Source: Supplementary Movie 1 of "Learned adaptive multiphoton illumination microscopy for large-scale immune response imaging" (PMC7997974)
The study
The authors develop a way to set two-photon laser power at each point in a curved, highly scattering sample from the sample's shape, and use it to image immune cells in mouse lymph nodes.

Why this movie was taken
It illustrates the problem of choosing laser power. A lymph node explant (outside the animal; the paper's work is in mouse) is imaged with an adaptive illumination scheme that was not appropriate for it: parts of the cortex at the bottom of the frame are given more excitation power than they should be. Single panel, 3D rendering in a bounding box, several fluorescence channels overlaid. The paper does not say which labels the colours report in this movie. Scale bar 100 µm. The printed time label runs from 0:00:00 to 40:30:08 (apparently h:min:s, about 40.5 h) over 55 frames; the paper does not state the interval. The small rainbow bar is labelled Time; its use here is not explained.

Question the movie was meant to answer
What happens, if anything, to the lymph node during imaging with this illumination scheme, and where?

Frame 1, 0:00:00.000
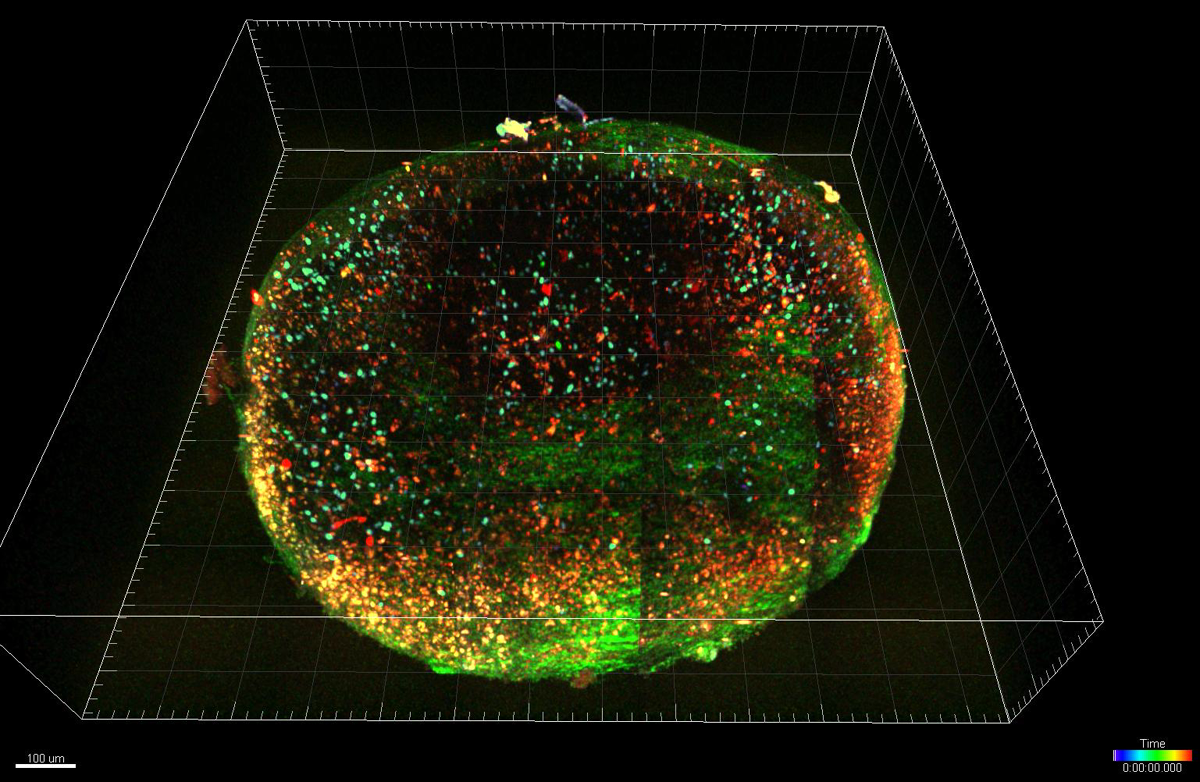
This is a mouse-type lymph node kept alive as an explant: a thin collagen capsule encloses a cortex and a deeper paracortex, through which lymphocytes normally crawl along a stromal network, scanning dendritic cells for antigen. Macrophages line the sinus beneath the capsule. The experiment probes how much light this tissue tolerates. Scattering weakens the focused beam with depth, so deep cells need more power, but the same power delivered to shallow cortex excites it too strongly; two-photon absorption rises steeply with intensity and can cause heating and oxidative damage.

At the start the node looks structurally intact, with a continuous rim of packed cells and discrete cells throughout. Small bodies already cling outside it at the far pole, one flank and the near margin, probably remnants of dissection. Several labelled populations intermingle in the interior, while one population appears densely packed and bright along the near cortical margin. Its identity is not given, and excess excitation could account for some of that brightness. Fibrous signal at the capsule is probably collagen second-harmonic emission, though the labels are unstated; its abrupt straight-edged step in the near cortex matches a boundary between imaging tiles, not an anatomical border. I see no obvious rupture or cell-free wound, but a single frame cannot show whether cells are migrating or already stressed.

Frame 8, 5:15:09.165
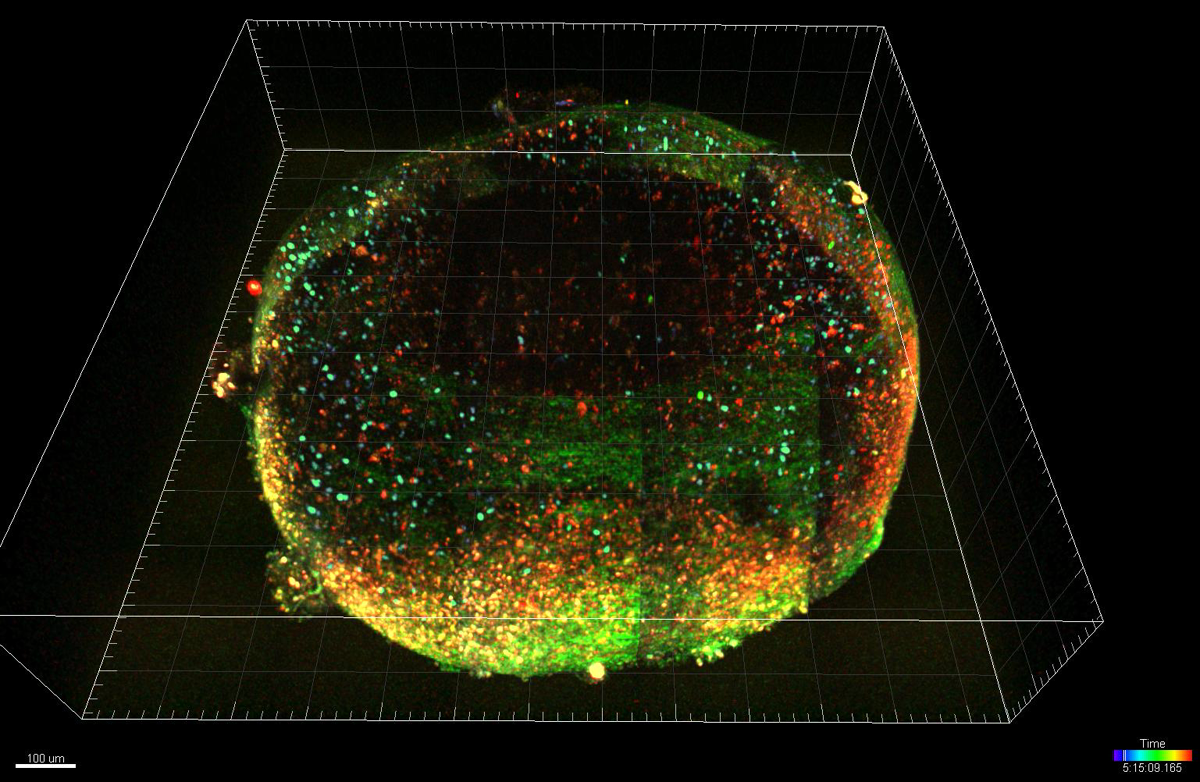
The cortex begins to burst through its capsule. At the corner of the overexposed near cortex, two very bright bodies light up in the closed rim by 0:45; cells sit outside it by 2:15, and by 3:00 a blister of cells bulges over a hooked strand of probable capsule fibre, then grows. On the neighbouring flank the packed rim thins from 0:45 into a gap several tens of micrometres wide, with saturated bodies just outside by 2:15. Another saturated body lights up then on the outer face of the near cortex.

Local heating probably weakens the capsule, and crowded lymphocytes then extrude; in swelling nodes they press outward against it [PMC9355878]. The authors blame excess power for this outflow, though nothing here reports heat. The near cortex also becomes more confluent and about a third brighter, which fits damage, since overirradiated tissue gains endogenous fluorescence [PMC4208781], or crowding.

Meanwhile one interior population nearly vanishes from the centre, falling to about a fifth by 3 h. Some cells may have crawled away, but those that remain dim as well, so bleaching or weaker excitation probably contributes, for example if the tissue shifted under a fixed power map; its outline does bulge slightly toward one flank.

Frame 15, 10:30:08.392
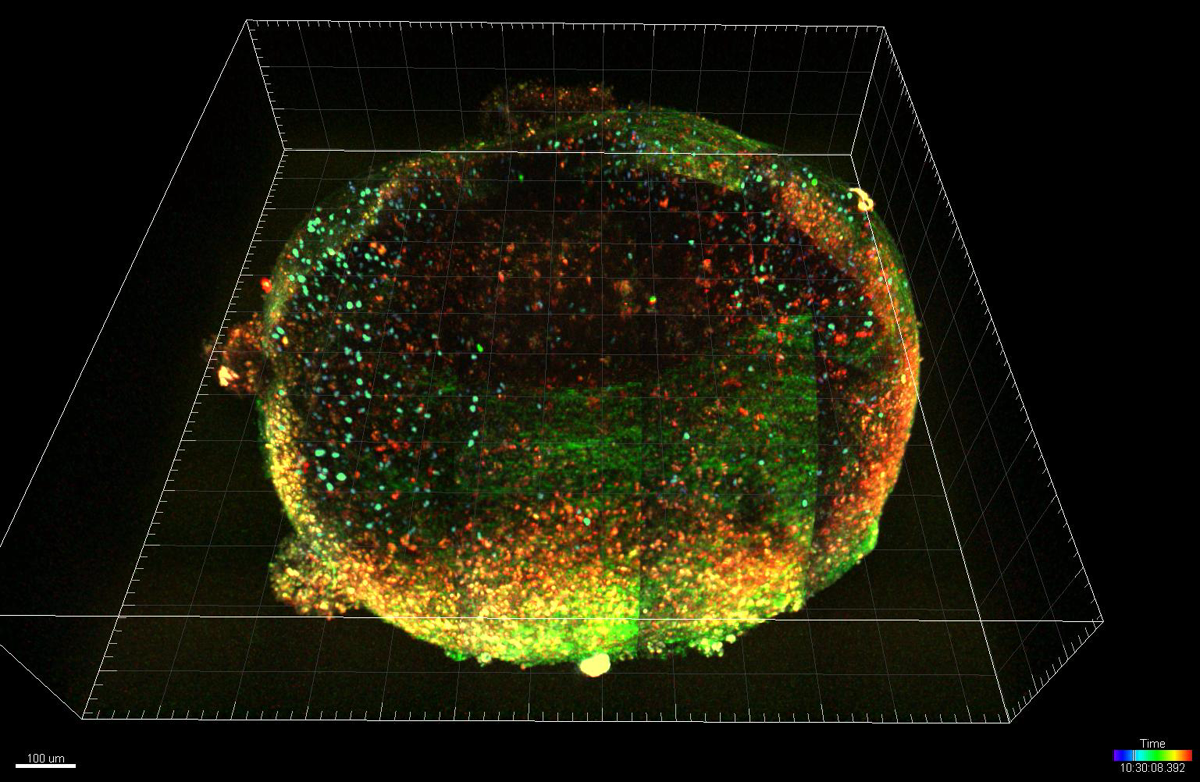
Parenchyma keeps spilling out of the node at three sites: the corner blister beside the overexposed cortex, the flank and the far pole. On the flank, the gap in the cortical rim stays open and nearly cell-free until about 7:30, then granular cells spread beyond it into a rounded cloud. The saturated body outside the gap enlarges between 6:00 and 7:30. The one on the outer face of the near cortex roughly triples in area in the same period, to about 50 µm across, so both probably lie in strongly heated spots or gather dying cells.

At the far pole two faint domes of cells merge and brighten. That site lies away from the near cortex and carried debris from the start, so a tear made during dissection could have opened there, and its link to overexposure is less certain.

In the depleted central interior, coarse, blurred cell-sized bodies become more visible from about 8–9 h, while the missing population stays nearly absent. They may be phagocytes loaded with debris, or stressed cells with rising autofluorescence. The missing population still persists on the flank, so its loss remains regional.

The near cortex becomes still more confluent and similarly bright in several channels, consistent with growing autofluorescence or crowding, and its margin draws in slightly.

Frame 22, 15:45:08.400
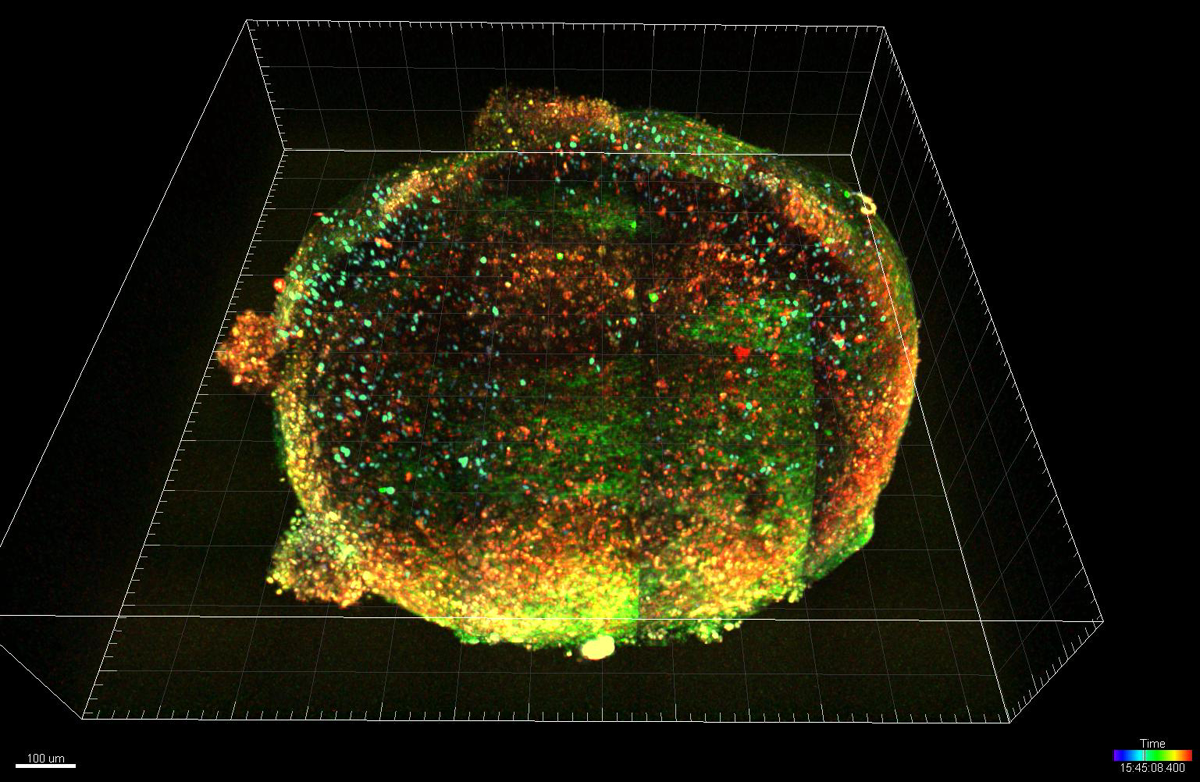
The node's depleted central interior partly recovers. From about 13 h, discrete cells of the missing population reappear there and toward the far pole. Crawling from the still-populated flank could explain some of this, since cell positions there rearrange between time points. But other cells also brighten and sharpen, and fibrous signal, probably collagen, emerges near the far pole with a straight tile-like edge. Such a shared gain suggests that changed tissue position relative to the power map restored some excitation, so much of the earlier "loss" was probably optical rather than cell death.

Outside the capsule the expelled tissue grows denser. On the flank, cells fill the gap in the rim and the cloud beyond it becomes a solid, rounded ball, while the saturated body at its edge fades; the far-pole mass enlarges strongly; the corner cluster changes little in size as its cells become rounder and brighter. Continued extrusion and aggregation both fit.

The near cortex and adjacent flank draw inward by roughly 20–30 µm, through loss of cells, slight shrinkage or shifting. The overexposed cortex remains densely packed and reaches its brightest, most confluent state, consistent with accumulating photodamage, although it still shows no internal wound.

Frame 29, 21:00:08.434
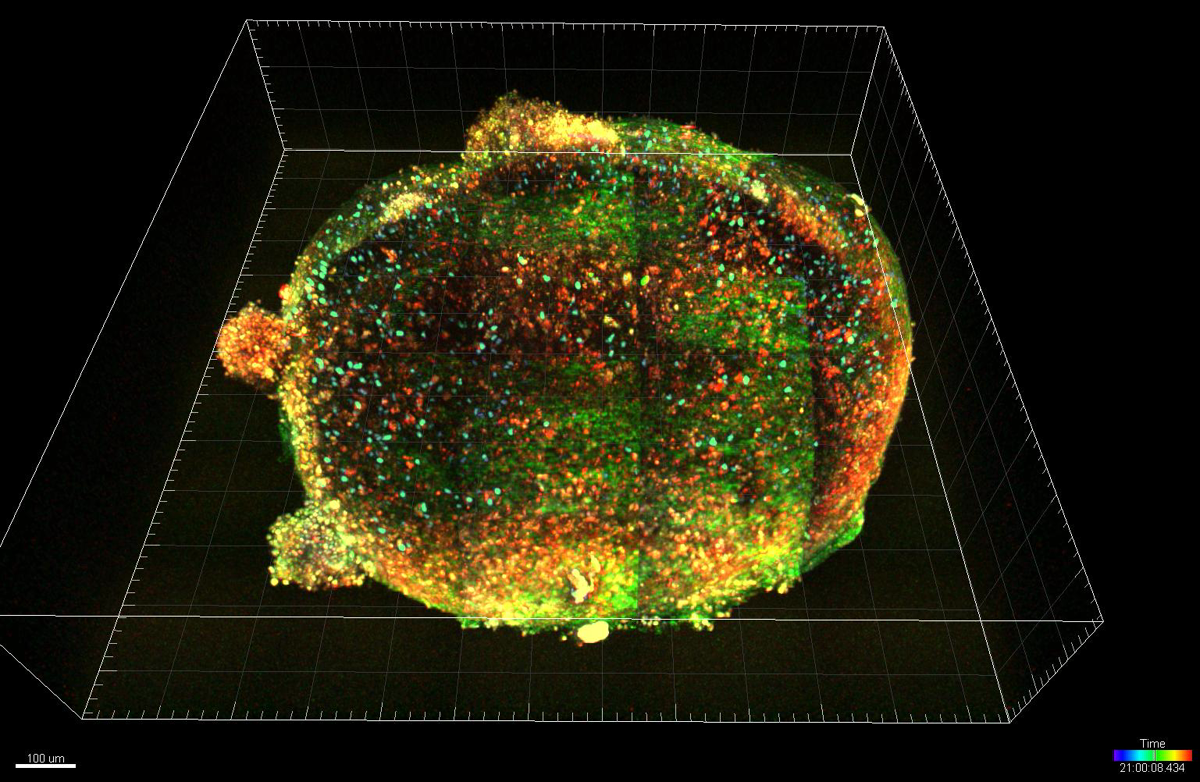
The overexposed near cortex, already breached at its capsule, now shows a second kind of injury, a probable focal burn inside the tissue. Between 16:30 and 17:15, a jagged, saturated structure roughly 80 µm across appears among the packed cells, bright in several channels at once. Its abrupt onset, shape and location fit a laser burn: absorption, perhaps by pigment or already damaged tissue, probably heats a small volume, and the denatured or charred material then emits broadly. In other irradiated tissue, carbon particles form under heavy multiphoton damage and may absorb light and heat it further [PMC4208781]. Incoming debris is less likely but not excluded. The lesion stays in place and its prongs shorten by 21:00, so I see no runaway spread. Surrounding cortex loses some of its confluent glare, through bleaching, cell loss or altered excitation.

Elsewhere the tissue is not uniformly failing. Cells of the formerly missing population spread further across the centre, changing positions in a way consistent with continued motility, while more collagen-like signal emerges near the far pole. The far-pole cluster brightens strongly from about 19:30, and the flank cluster rounds up, suggesting further cell accumulation or compaction.

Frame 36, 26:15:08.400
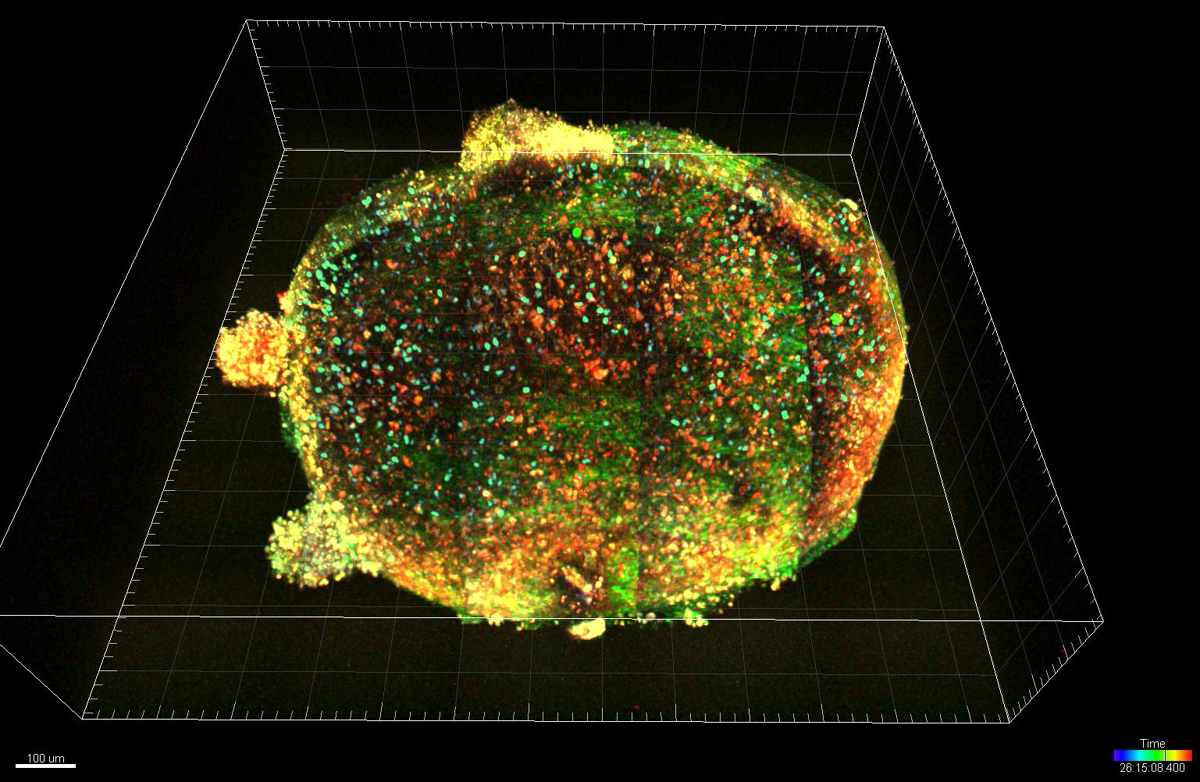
The damaged near cortex now develops a visible local wound. Between 22:30 and 24:00 a dark, cell-poor halo, several tens of micrometres wide, opens around the saturated lesion and persists to 26:15, while the lesion itself dwindles to a stub among small bright granules, lengthens into a rod by 25:30, then dims. The halo is already obvious at 23:15, within one time point. This sequence supports a burn: heated tissue probably coagulates or vaporises, and neighbouring cells die, detach or bleach. Shadowing could deepen the darkness. Cortex farther from the lesion stays populated, so the wound is local.

The deeper node is not collapsing. Its labelled cells become more discrete and plentiful across the centre, and positions keep changing, consistent with motility plus recovered excitation. Outside the capsule, the flank and far-pole clusters brighten across channels, and the corner cluster resolves into coarse, rounded bodies. These expelled cells may be rounding up and becoming autofluorescent as they die, although compaction or stronger excitation could contribute.

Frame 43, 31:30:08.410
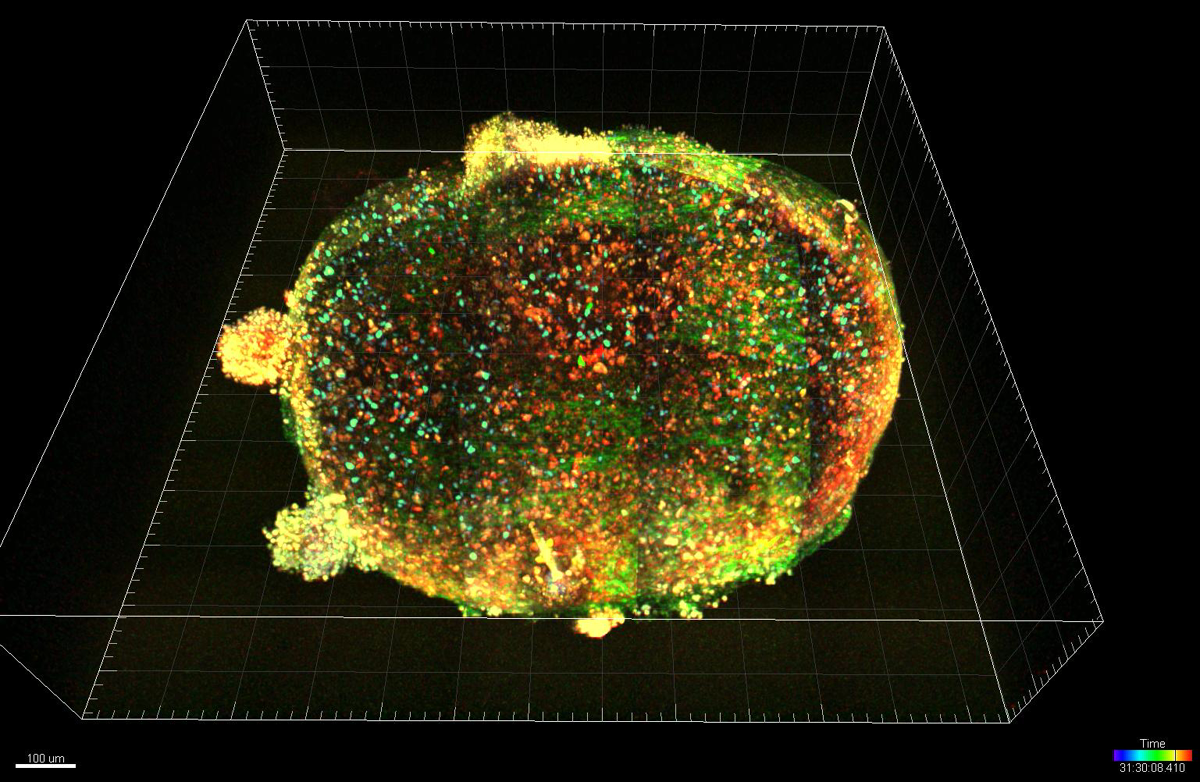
The node goes on shedding cells at two new places. Beside the burn, from 30:45, rounded cell-sized bodies emerge at the capsule and pile against the saturated body on its outer face. Between the flank and far-pole clusters, a faint granular patch appears outside the capsule by about 27 h. The older flank cluster becomes smoother and more compact and the far-pole cluster flattens slightly, consistent with compaction there.

Rounded bodies also gather inside the wound, and by 30:45–31:30 several crowd against the rod, although much of the halo stays dark. Living cells may be moving in. In zebrafish, neutrophils reach a laser wound within minutes [PMC7372224], so a response hours later, in an explant without blood supply, does not particularly favour neutrophil swarming; resident phagocytes, tissue settling inward or recovering excitation could look similar, and without known labels I cannot identify the bodies.

The rod re-brightens and reaches roughly 100 µm by 27:00, then pivots steeper by 28:30–30:00. A detached rigid object shifting in soft, damaged tissue fits this better than a lengthening burn, so coagulated matrix or an absorbing fibre that triggered the injury are both possible.

Deep cells still change position, so at least part of the node probably remains alive.

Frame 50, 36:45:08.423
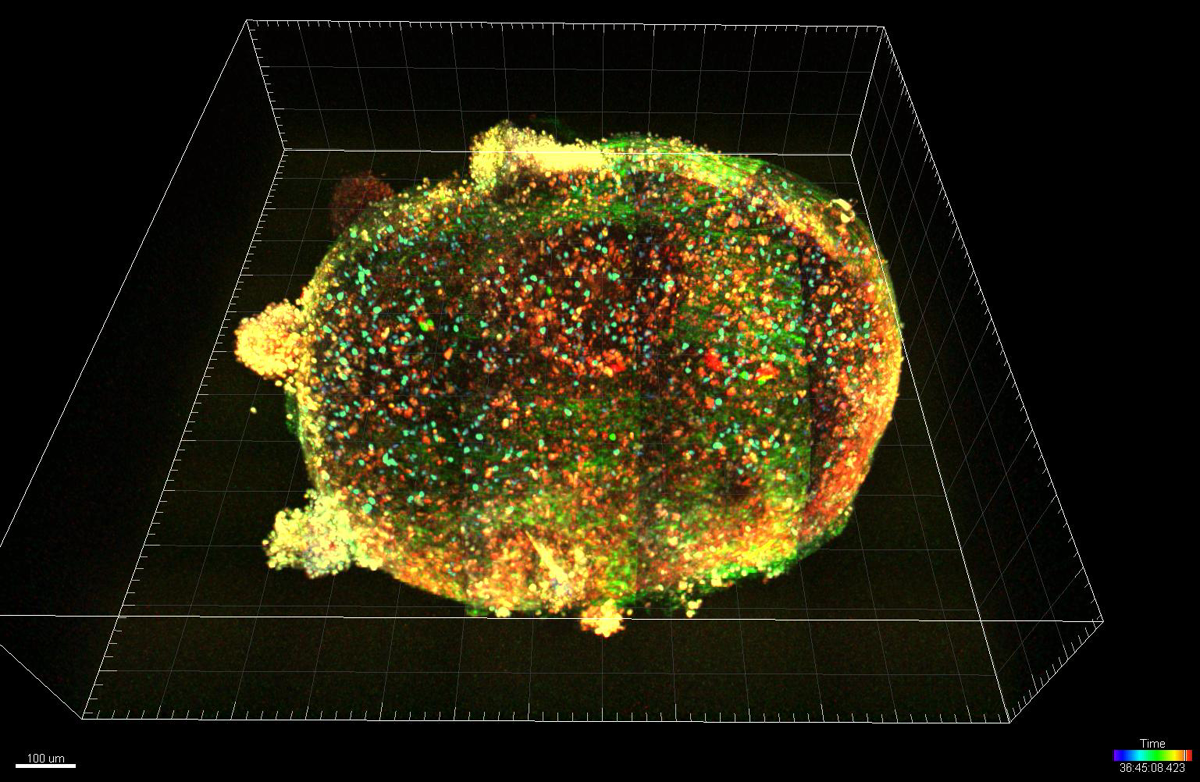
The node is still losing cells through its capsule, most strikingly beside the burn. The saturated body on the outer face of the near cortex is overgrown from the capsule side by discrete rounded cells, and by 35:15–36:00 it has become a lobed mass roughly 60 µm across. This is probably parenchyma extruding where the capsule over the burned cortex has failed, though cells clumping on existing debris would look similar.

A second site lies far from the burn: between the flank and far-pole clusters, the faint granular patch outside the capsule gains signal steadily and becomes a rounded mass roughly 100 µm across by 36:45. Unlike the older clusters it emits mostly in one channel, so it may hold a different cell mix, although weaker excitation could also hide the other labels.

The flank cluster moves inward by about 20 µm and the far-pole cluster recedes slightly, which fits compaction of expelled tissue, settling or gradual shrinkage.

At the burn, the rod persists and loses its side prong, while cell-sized bodies fill more of the former halo. The wound does not spread. Deep cells keep rearranging, consistent with surviving motility, but the spacing between time points prevents tracking individuals.

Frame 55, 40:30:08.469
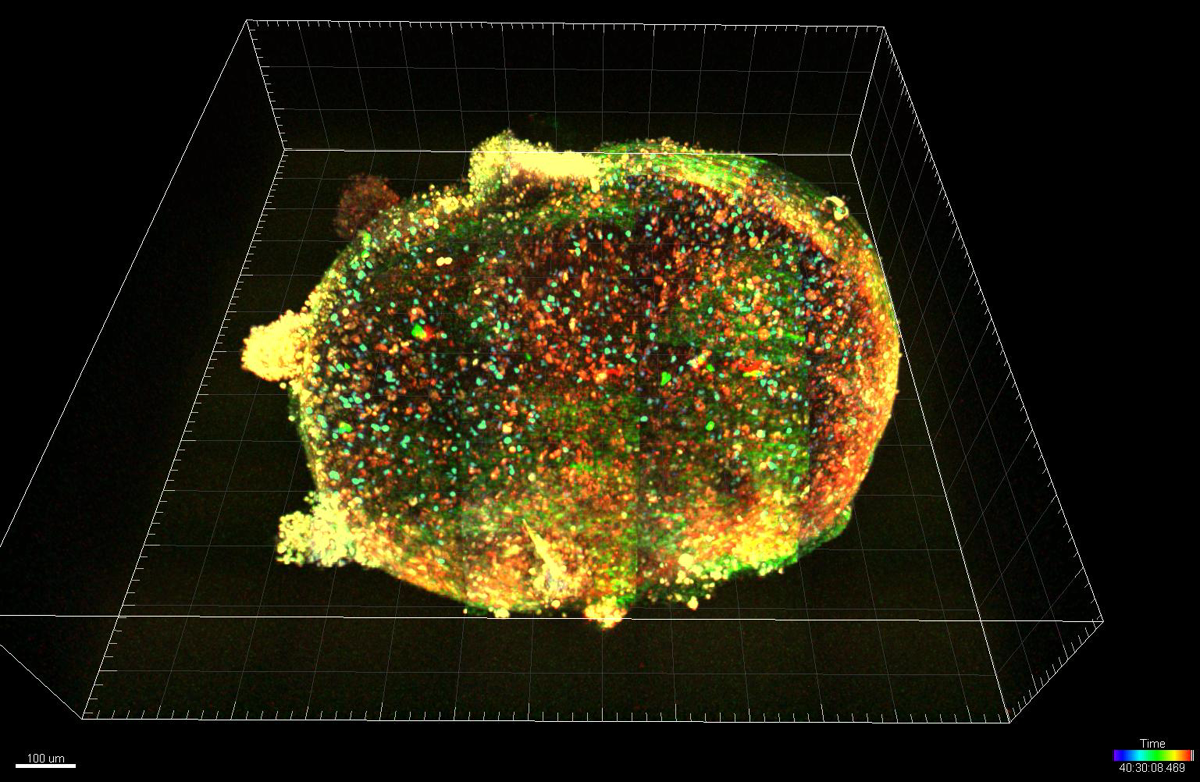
The expelled tissue compacts while the explant itself changes little in outline. The flank, corner and far-pole clusters draw inward by roughly 10–25 µm, but the capsule between them moves by less than about 10 µm and the near margin stays still. The flank cluster becomes a smoother, saturated cone, probably through cell compaction and death, and the corner cluster shrinks as its rounded cells brighten. The newest mass, between flank and far pole, stops enlarging but brightens and gains signal in a second channel, so shedding there may have slowed while its cells change or are better excited.

In the interior, a few large, very bright bodies emerge. One doublet, with different labels side by side, brightens and stays in place for nearly four hours. A sessile phagocyte with its cargo or two dying cells in contact would fit, but this is a guess. Smaller cells around it still rearrange, consistent with some surviving motility.

At the burn, the rod keeps its length and its base is buried in small rounded bodies. The burn remains confined to near cortex, which supports local overexposure, but the node's injury is wider than the burn, since masses of expelled cells remain outside the capsule at several sites. Heat and photochemical damage cannot be separated here.

